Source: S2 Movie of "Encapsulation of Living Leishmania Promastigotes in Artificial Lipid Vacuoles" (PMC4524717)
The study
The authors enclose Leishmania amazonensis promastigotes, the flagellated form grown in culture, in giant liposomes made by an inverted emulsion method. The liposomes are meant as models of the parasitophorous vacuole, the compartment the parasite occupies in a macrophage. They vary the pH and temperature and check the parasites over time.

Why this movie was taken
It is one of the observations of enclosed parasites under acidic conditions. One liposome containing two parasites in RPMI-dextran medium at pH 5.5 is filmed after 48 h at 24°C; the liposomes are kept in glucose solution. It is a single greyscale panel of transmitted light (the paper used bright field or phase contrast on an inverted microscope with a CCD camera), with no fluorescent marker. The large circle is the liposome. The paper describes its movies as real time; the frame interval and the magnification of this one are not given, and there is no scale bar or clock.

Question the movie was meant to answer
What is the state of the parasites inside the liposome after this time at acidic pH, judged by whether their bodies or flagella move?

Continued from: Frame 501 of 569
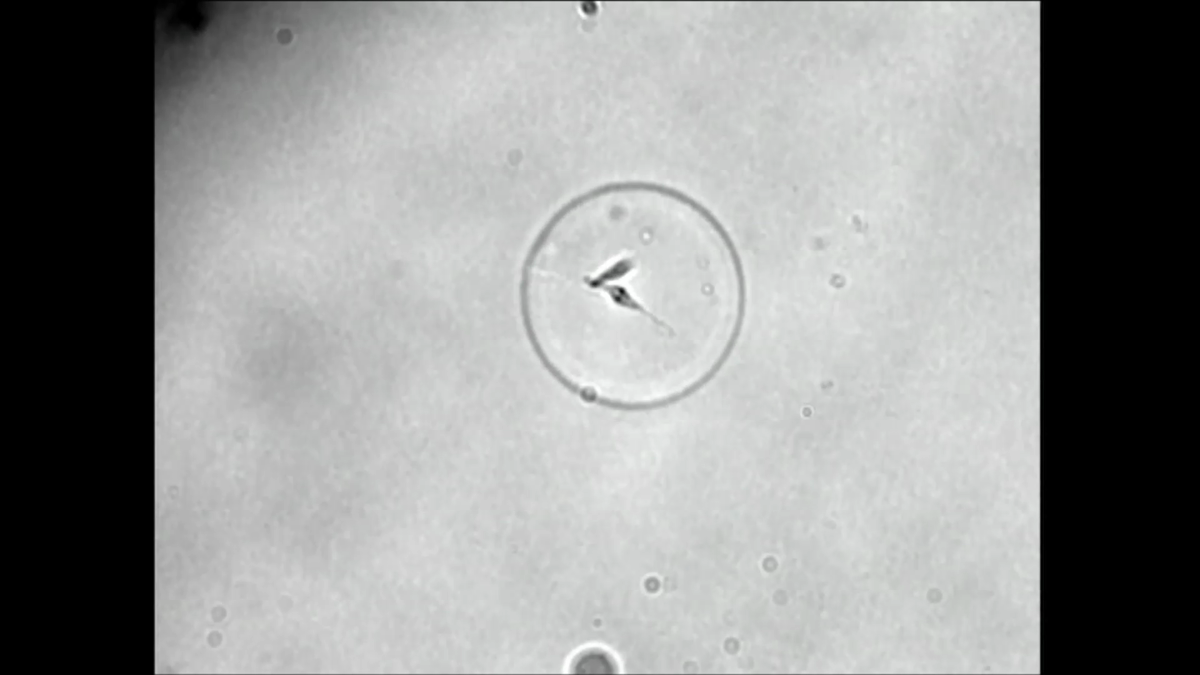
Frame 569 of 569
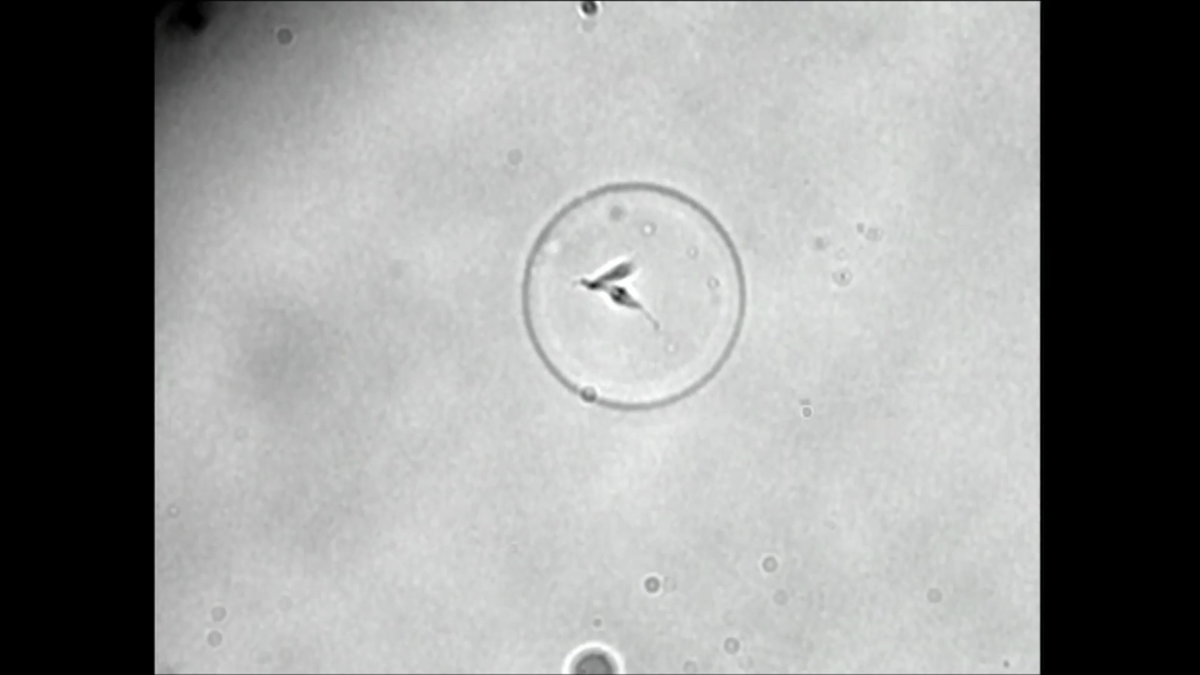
The broader parasite's flagellum keeps bending to the end of the recording, strong evidence that its dyneins still have ATP after 48 h at pH 5.5. A bend near its visible end moves steadily in to the body tip over about twenty frames; the shaft straightens, and a second bend then makes the same journey. These are tip-to-base waves, the mode that normally pulls a Leishmania cell forward. The second starts roughly thirty frames after the first. The flagellum then straightens and ends short with a dark tip, which may be a stretch turned along the line of sight. The membrane stays similarly sharp, so refocusing explains little of this, though the shaft could dip in depth.

The slender cell's flagellum is less certain: a faint distal line comes and goes, leaving a short basal piece, probably by tilt.

The bodies shift only slightly, with the earlier turning halted and the broader cell's rear still against or over its neighbour's front. The pair therefore remains motile and promastigote-like without swimming. Opposed pulling by the two flagella, contact, slow beating or dextran viscosity could each limit propulsion; the movie cannot separate them.

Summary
Two Leishmania promastigotes remain enclosed in one round, intact vesicle. Dynein motors powered by ATP bend each flagellum, and this normally pulls the cell forward flagellum first. Here, after 48 h at pH 5.5, the parasites beat, rock and turn but do not swim across the vesicle; the pair shifts by only about a tenth of its diameter. The movie has no clock, so I give frame numbers.

The slender cell's flagellum sends bends from tip to body about every six frames, most regularly in frames 1–38, and less evenly until at least 320. It nearly stops between about 432 and 456. The broader cell's flagellum is long and works more slowly. Its bends slide from base to tip in frames 154–163, 197–209, 331–350 and 470–492, then from tip to base in 507–529 and 541–556. It holds one bend between about 398 and 420. The pair pivots roughly 25–30 degrees in frames 465–499, during one of the outward bends. Between about 353 and 465, focal changes alter the apparent body shapes and gaps, so I do not read these as flexing, separation or division. The recording skips once, at 501. Both cells keep the promastigote form throughout.

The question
The movie answers favourably: the parasites are motile, so both are very probably alive after 48 h at pH 5.5 and 24°C. The best evidence is flagellar waves followed over successive images at fairly steady focus: the slender cell in frames 1–38, and the broader cell in 331–350, 470–492 and 507–556. Their bodies also turn in frames 31–103 and 465–499, although passive rotation could contribute. Movement needs ATP and a defended cytosolic pH, which a plasma-membrane proton pump provides in this species (PMC6884021), but neither is measured here.

The evidence is stronger for flagella than for bodies, and neither cell swims. Health cannot be graded, because this movie has no viability marker, matched neutral control or earlier time point. One frame in six is a repeat, as in conversion from 25 to 30 frames per second. If playback is real time at that rate, the slender cell beats near 5 Hz, against about 20–25 Hz for swimming Leishmania in culture (PMC7595685). This is conditional, and a faster beat sampled too rarely could look the same. Nor does one vesicle show how common survival is.

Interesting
First, bending gives turning but little travel. The flagella point in opposite directions, so two cells in contact could pull against each other; slow beating or viscous dextran could also limit thrust. In the study's movie taken right after encapsulation at pH 7.5, most enclosed bodies also stay near one place over about 120 frames, so poor travel need not be an acid effect. I am confident of the poor propulsion, not its cause. High-speed imaging of single and paired parasites, at neutral and acidic pH and varied dextran, would separate these.

Second, the two cells beat differently. The slender one shows tip-to-base waves wherever direction can be followed, while the broader one makes slow bends that change direction, and one outward bend coincides with the pair's largest turn. In other work base-to-tip beats turn the cell by about thirty degrees each (PMC5110981), and cAMP favours this mode. Confidence is good for direction, moderate for the link to turning. The broader cell is also stouter, with dense internal bodies, so it could be stressed, at another cell-cycle stage, or beginning to remodel, though its long flagellum argues against completed amastigote conversion. High-speed imaging with viability, DNA and stage markers would test this.

Third, flagella reach close to the membrane, yet its outline shows no obvious local deformation. Membrane tension may exceed flagellar force, or the tips may not touch it. My confidence is low at this resolution. A labelled membrane, three-dimensional imaging and vesicles of different tension would show whether flagella push on it.

